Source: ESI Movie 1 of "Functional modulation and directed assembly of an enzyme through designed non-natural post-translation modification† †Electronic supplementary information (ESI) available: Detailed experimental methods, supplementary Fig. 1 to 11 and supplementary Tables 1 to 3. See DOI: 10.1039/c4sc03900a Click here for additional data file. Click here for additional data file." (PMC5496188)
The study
The authors put the non-natural amino acid p-azido-phenylalanine at chosen positions in the antibiotic-resistance enzyme TEM β-lactamase, attach adducts to it by copper-free Click chemistry, and test effects on enzyme activity and on interfacing with graphene.

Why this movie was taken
It belongs to the graphene part. Purified TEM carrying the azido residue at position 165 (W165azF) was coupled to a DBCO–pyrene adduct, then incubated at 1 nM for 10 min on CVD monolayer graphene on copper foil, rinsed and dried with nitrogen. There are no cells and no fluorescent marker. The same area was imaged repeatedly by tapping-mode atomic force microscopy, up to 10 scans; how movie frames map onto scans is not stated. Single panel; colour presumably shows height (brighter = higher). The view can drift between scans. No scale bar, colour scale or clock is shown, and the scan interval is not given.

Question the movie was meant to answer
How do the pyrene-modified protein molecules on graphene behave when the AFM tip scans the same area repeatedly?

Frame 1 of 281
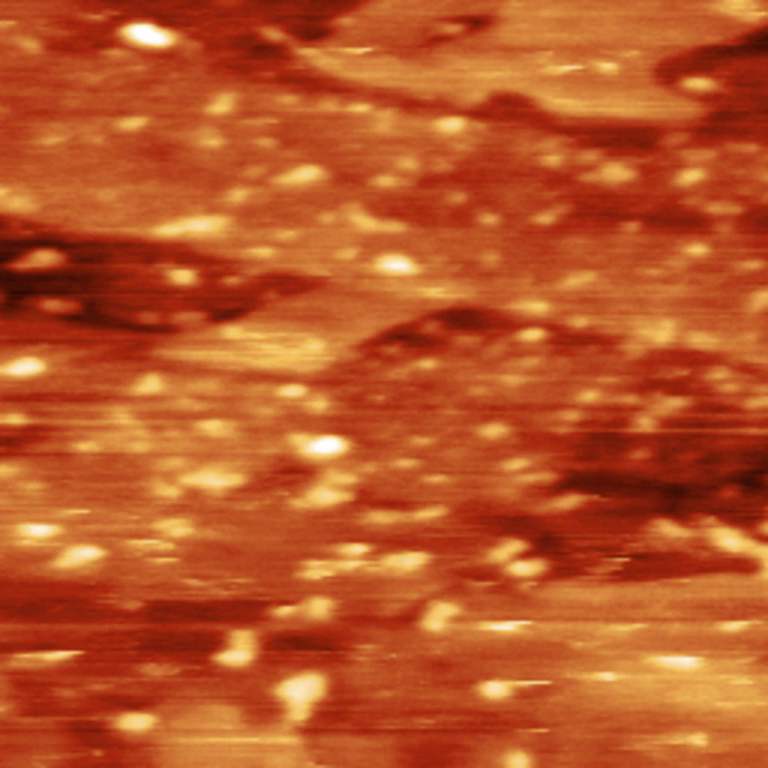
The movie films a purified antibiotic-resistance enzyme, TEM β-lactamase, dried onto graphene, so it probes attachment rather than catalysis. In bacteria TEM, a compact globular protein of about 29 kDa, hydrolyses the β-lactam ring of penicillins. Residue 165 lies in the Ω-loop beside the catalytic Glu166, near the active-site entrance. Here its tryptophan is replaced by azidophenylalanine, whose azide reacts with DBCO to give a covalent triazole link to pyrene. Pyrene's flat aromatic rings are known to stack on graphene through non-covalent π–π contacts, so each enzyme should be held by one defined point, though the protein surface may also stick nonspecifically. Repeated tapping tests whether that hold resists the tip's push.

At the start, protein is probably already spread over the surface: many discrete raised bodies sit on both the higher terraces and the lower troughs of the graphene-covered copper. Their varied heights and sizes suggest single molecules alongside clusters, but height alone cannot exclude residue, and tip shape broadens them. Most are complete, rounded bodies, so they stayed put while the tip crossed them. Short streaks along scan lines, commoner in the lower half, may mark loosely held molecules being nudged, or feedback noise. Only later scans can separate firm anchoring from movement.

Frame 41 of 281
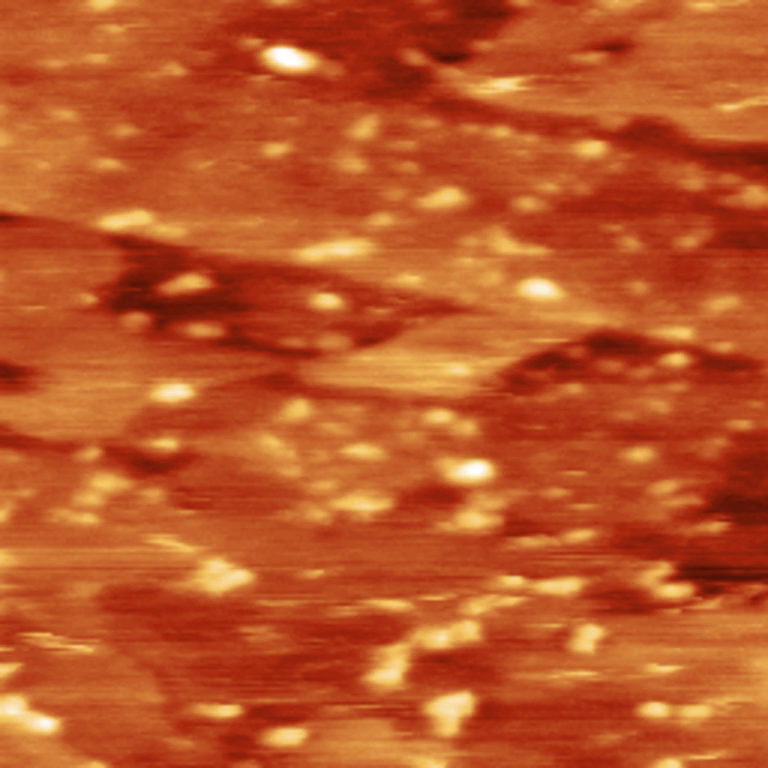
Most of the deposited TEM holds its place under repeated tapping, while a minority of bodies rearrange. The whole pattern has shifted, but graphene terraces and adsorbed bodies shifted together, so this is drift rather than protein sliding. Relative to the terrace edges, the tallest bodies and the small ones in the troughs keep their positions and spacing, so their adhesion outlasts the tip's sideways push. Pyrene stacking could supply that grip, though nonspecific protein–graphene contact would look the same.

The exceptions lie in the lower part of the area, where streaks were commonest. One of two neighbouring bodies there is gone, and its partner is now a larger, three-lobed cluster, so the tip probably pushed one against the other. A smaller body nearby has disappeared, and a streak beside another has been replaced by a second rounded body. This supports the earlier reading that some streaks were loosely held material, perhaps protein lacking a good pyrene contact or only resting on other protein.

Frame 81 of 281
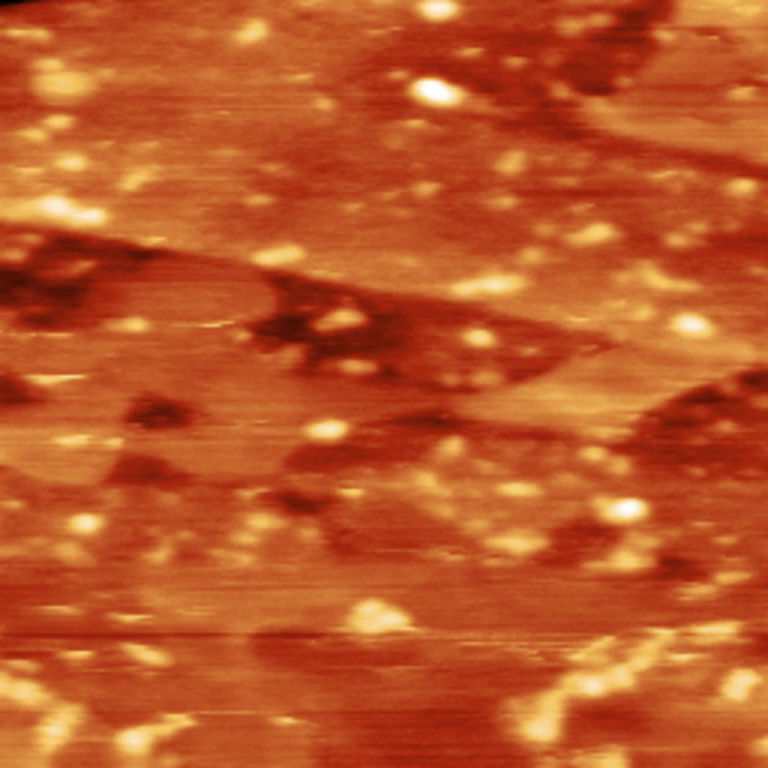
The TEM molecules keep splitting into a firmly held majority and a loose minority. The view has drifted further, but the tallest body, the isolated terrace bodies and the three in the central trough keep their spacing to one another and to the terrace edges, so their adhesion survives more tip passes.

The loose fraction rearranges mainly where it did before. In the row of bodies near the three-lobed cluster, the streaked gaps have filled, leaving an almost continuous ridge. The tip has probably gathered weakly held protein against bodies that were already anchored, with protein–protein contact holding it there. A blunted tip could also merge neighbours, but isolated bodies have not widened to match. An isolated body near the cluster has disappeared. On the rim of a small trough, another held its place at first but now shows only as a faint streak nearby, so attachment can fail after surviving earlier passes. None of this distinguishes pyrene stacking from nonspecific adsorption.

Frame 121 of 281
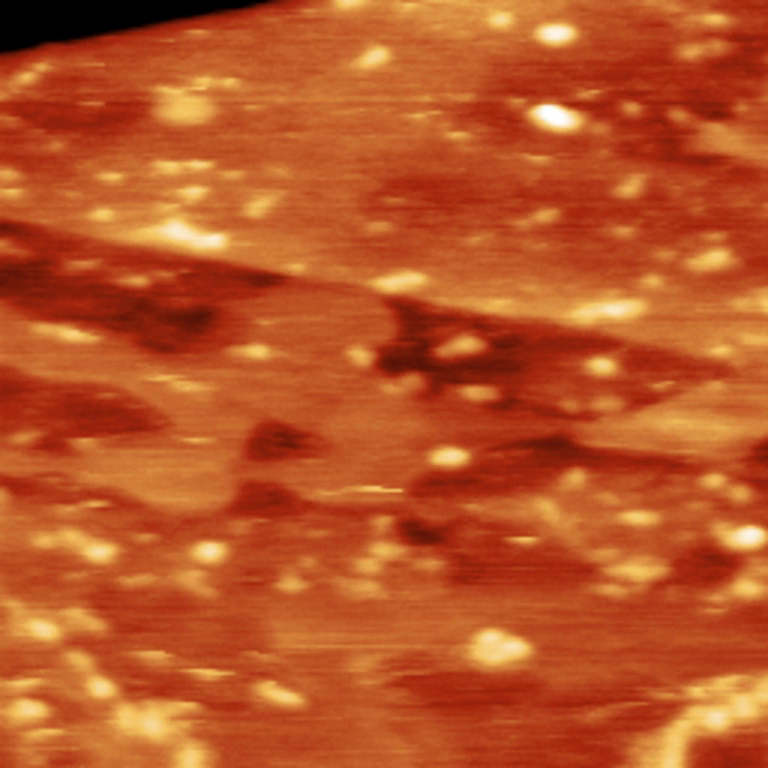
The anchored TEM population survives another stretch of scanning, while loose material keeps moving and can settle again. Despite further drift, the tallest body, the three in the central trough and the three-lobed cluster keep their mutual spacing. The cluster has not grown or broken up, so material gathered earlier can become stable.

On the left rim of the central trough, a small body was already lodged and a streak ended just beside it. In the next image the streak was gone and the body was larger, and it stayed so. The tip probably dragged weakly held protein along the terrace until it met protein already anchored at the step, which now holds it.

Other loose particles keep travelling in the same direction along the scan lines. The particle dislodged beside the small trough below shows as a streak a little farther on in each image. Another streak, on the smooth terrace left of the small troughs, advances by similar short steps toward them. Small, repeated one-way steps suggest the tip nudges weakly held particles on each pass; random wandering would not favour one direction. A new streak along a nearby terrace edge, and small rearrangements on the upper terrace, show that loose material is not confined to the lower area. Whether each particle is protein is uncertain.

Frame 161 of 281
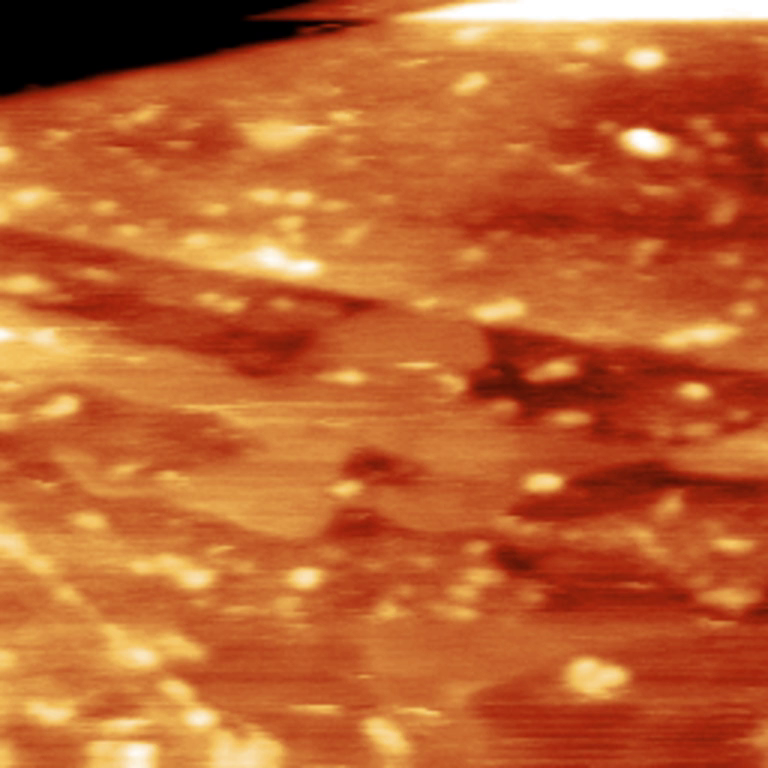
The anchored TEM population still holds, and the loose fraction keeps shifting and re-settling. The tallest body, the bodies in the central trough and the three-lobed cluster keep their mutual spacing while the drift itself slows. The bright body and curved ridge formerly near the right side have drifted out of view, so their absence is not detachment.

The streak that had advanced across the smooth terrace moved on again, reached the edge of the small troughs, and was then replaced by a rounded body on the neck between them. The simplest reading is one weakly held particle, nudged a short way along the scan direction on each pass until the step gave it extra contact and it lodged. A rounded shape where there had been streaks suggests it now stays put while the tip crosses. The separate streak below the central trough lengthened farther along the scan direction, then vanished, so that particle moved elsewhere or left the surface.

On the upper terrace, a broad, low body that had stayed round now looks ragged, either because the tip disturbed a softer aggregate or because loose material beside it moved across it. The dark wedge and straight-edged bright band entering at the top are not deposited protein: the wedge moves with the substrate, so it is probably a tall step in the metal, and line-by-line levelling of the image creates the band.

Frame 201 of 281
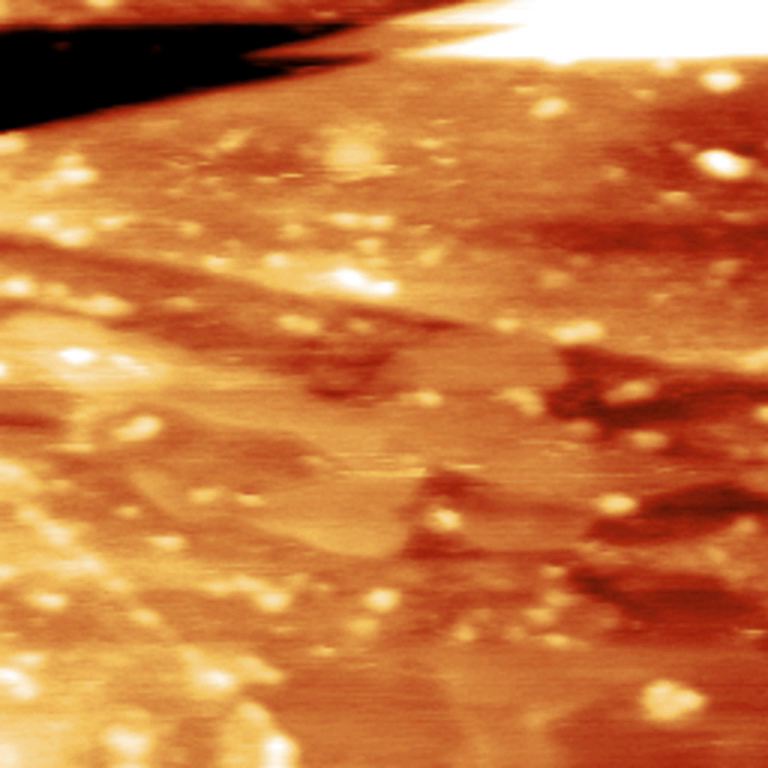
The anchored TEM population still resists the tip, while loose material changes only in jumps: the picture is identical for twenty frames, then replaced, so each jump is a new scan and nothing is seen between scans. Despite further drift, the tallest body, the bodies in the central trough still in view and the three-lobed cluster keep their spacing.

The body on the neck between the two small troughs did not stay put: it gave way to a smaller, streaked body, then a rounded body appeared slightly farther along the scan direction. The simplest reading is the same weakly held particle pushed a short way before it lodged again, so step edges slow mobile material rather than hold it permanently.

The body on the central trough's left rim has probably captured material a second time. A streak on the terrace beside it stretched until it touched the body, and in the next image the streak was gone and the body extended back along the terrace as a larger, bent mass. Protein already anchored at a step may therefore trap loose protein that reaches it.

The broad upper-terrace body is rounded again, so its earlier raggedness was temporary. Small bodies beside it now appear as streaks, so they are weakly held. Pyrene's contribution remains untested without an unmodified control.

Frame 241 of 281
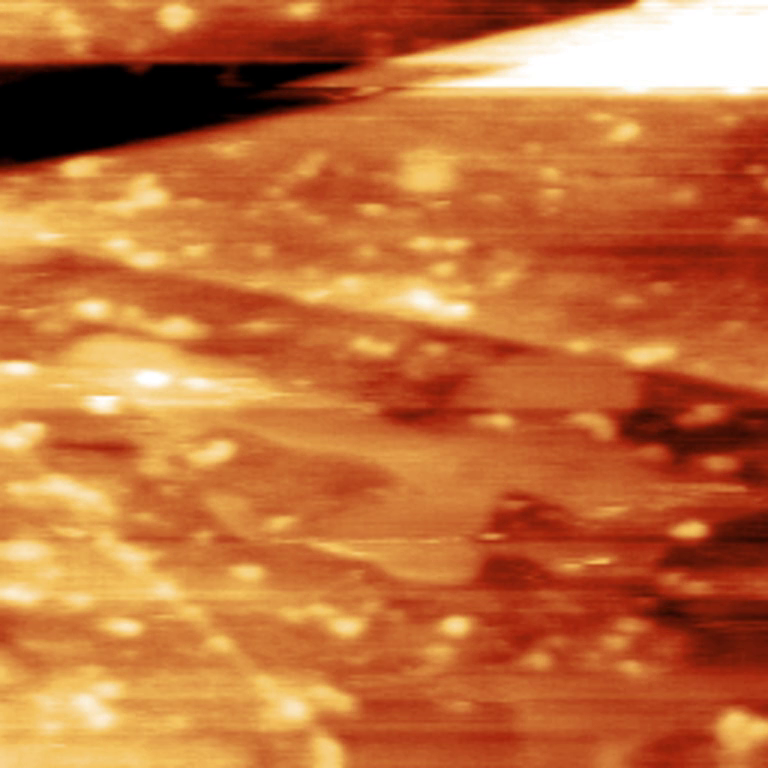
The firmly held TEM keeps its grip while the weakly held fraction is still being displaced, so many scans have not exhausted that mobile pool. The bodies in the central trough and the one on its left rim keep their spacing. Drift has carried a tall upper-terrace body out of view and clipped the three-lobed cluster, so neither was lost from the graphene.

The body on the neck between the small troughs stayed at first, with streaks beside it, then vanished. Streaks now lie farther along the scan direction, consistent with the tip dislodging the same particle again. A small body on the terrace to its left also disappeared.

Beside the broad upper-terrace body, two small features have apparently shifted in the same direction, from streaks to rounded bodies. If they are the same particles, streaking marked movement rather than permanent detachment. Stronger line noise makes these faint matches tentative, and the broad body itself remains compact.

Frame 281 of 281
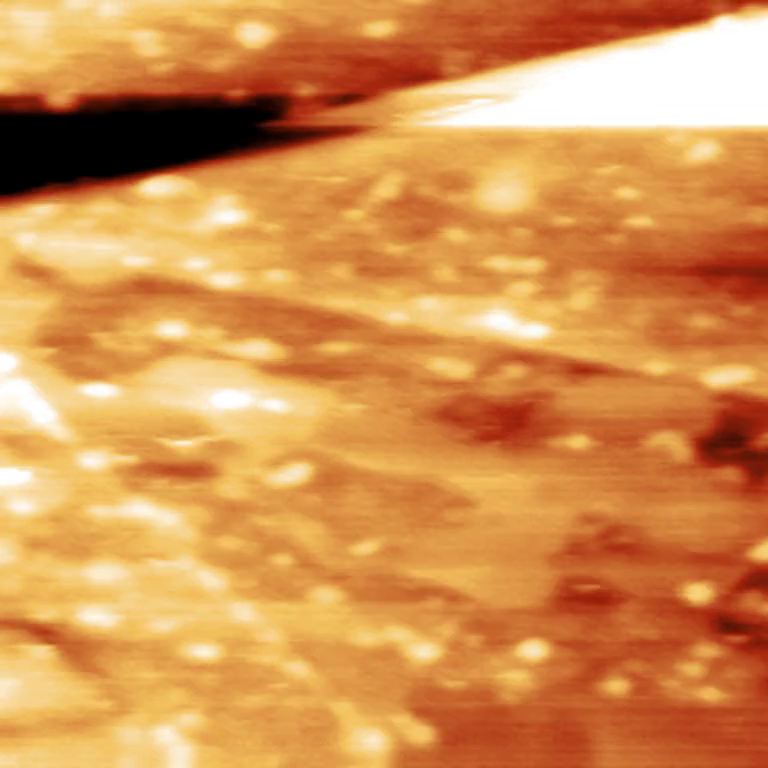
Most of the TEM is still in place at the end of the movie, while the tip keeps dislodging and re-seating a small, weakly held fraction. The surface changed in two steps, one for each new scan. The broad upper-terrace body, the bright pair on the terrace edge and most isolated bodies keep their spacing. The central trough has largely drifted out of view, and the tall material now at the left edge has drifted in, so neither change means detachment or new deposition.

One bright body just below the tallest remaining one flattened to a short streak, then to a fainter one. It was not a long-anchored molecule giving way: a streak lay nearby when this part of the surface first came into view, so it probably belonged to the loose fraction and only lodged for one scan. Conversely, the streaks beside the small troughs gave way to a rounded body, which then sat slightly farther along the scan direction, probably the same particle lodging again.

Overall, adhesion is uneven: most bodies hold and a few are pushed. Firm pyrene anchoring of most molecules, with some protein poorly attached, would explain this. But tapping is a gentle mode that does not necessarily remove non-specifically bound protein from graphene (PMC9078156), so without an unmodified control, nonspecific adsorption would fit as well.

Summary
The system is purified TEM β-lactamase dried onto graphene. Each enzyme is meant to be held by one pyrene at residue 165, stacked on the carbon sheet, while the tapping tip supplies a disturbing force. Times are frame numbers, because no scan clock is given. The file holds 15 different images, each repeated for 20 frames (the last for one), so changes occur only at those steps.

The tallest body kept its place until drift carried it away after 201, and the bodies in the central trough did so for as long as each stayed in view. One body on a terrace stayed in view throughout, reaching the edge by 281. A smaller fraction moved. By 21, one of two neighbours had vanished while the other became a three-lobed cluster, and by 81 a nearby row had merged into a ridge. Both then held until drift clipped them or carried them off. From 81 to 281, what is probably one loose particle travelled about a quarter of the image width in short one-way steps, streaking across a smooth terrace, lodging on the neck between the small troughs (161, 201), then moving on (241, 281). Other loose particles moved the same way along the scan lines. A body on the central trough's left rim grew twice (101, 201) as a neighbouring streak disappeared, and kept the added material. Adhesion is therefore uneven.

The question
The movie answers this partly. From one image to the next, about 70% of detected raised features are found again at the same place relative to the terraces, against about 10% expected by chance. Most bodies therefore resist repeated tapping (1, 81, 161, 201). A minority are pushed along the scan direction, gathered into clusters or re-lodged (1 to 81; 161, 201, 281), and this mobility persists to the end. The shared direction points to the tip as the cause.

Drift replaces almost the whole field between 1 and 281, so stability is shown by overlapping views rather than by one population followed throughout. Whether pyrene provides the grip is not shown, because there is no unmodified protein or bare-graphene control. Persistence alone is weak evidence: in related work on azide-modified proteins on graphene, tapping was judged too gentle to be sure of removing non-specifically bound protein, though poorly attached protein, including wild-type TEM, fouled the tip and degraded later scans (PMC9078156). Height alone also cannot prove that each body is TEM, or distinguish single molecules from aggregates. A vanished body may have moved or left the surface.

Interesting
1. Bodies line up along a narrow straight ridge (161, 201, 281). It could be a graphene wrinkle that captures protein through curvature or extra contact, or bare wrinkle peaks that only look like protein. I am moderately sure of the alignment and unsure of the cause. Imaging the same wrinkle before and after deposition, with Raman mapping, would test it.

2. Smooth lobed terraces beside the central trough carry few bodies compared with neighbouring terraces (81, 161, 201). They may differ in layer number, cleanliness or graphene coverage, which would alter pyrene binding, or the tip may have swept them; loose particles do slide across them (81 to 141) and lodge at or near their edges. I am fairly sure of the sparse coverage and unsure why. Raman mapping and imaging first at minimal force would separate these.

3. The broad, low upper-terrace body looks ragged in one image (161) but rounded before it and again by 201 and 281. It may be a soft protein aggregate that deforms and recovers, though loose material passing over it or unstable feedback could look the same. My confidence is low. Force curves, phase imaging and repeated scans at varied setpoints would help.

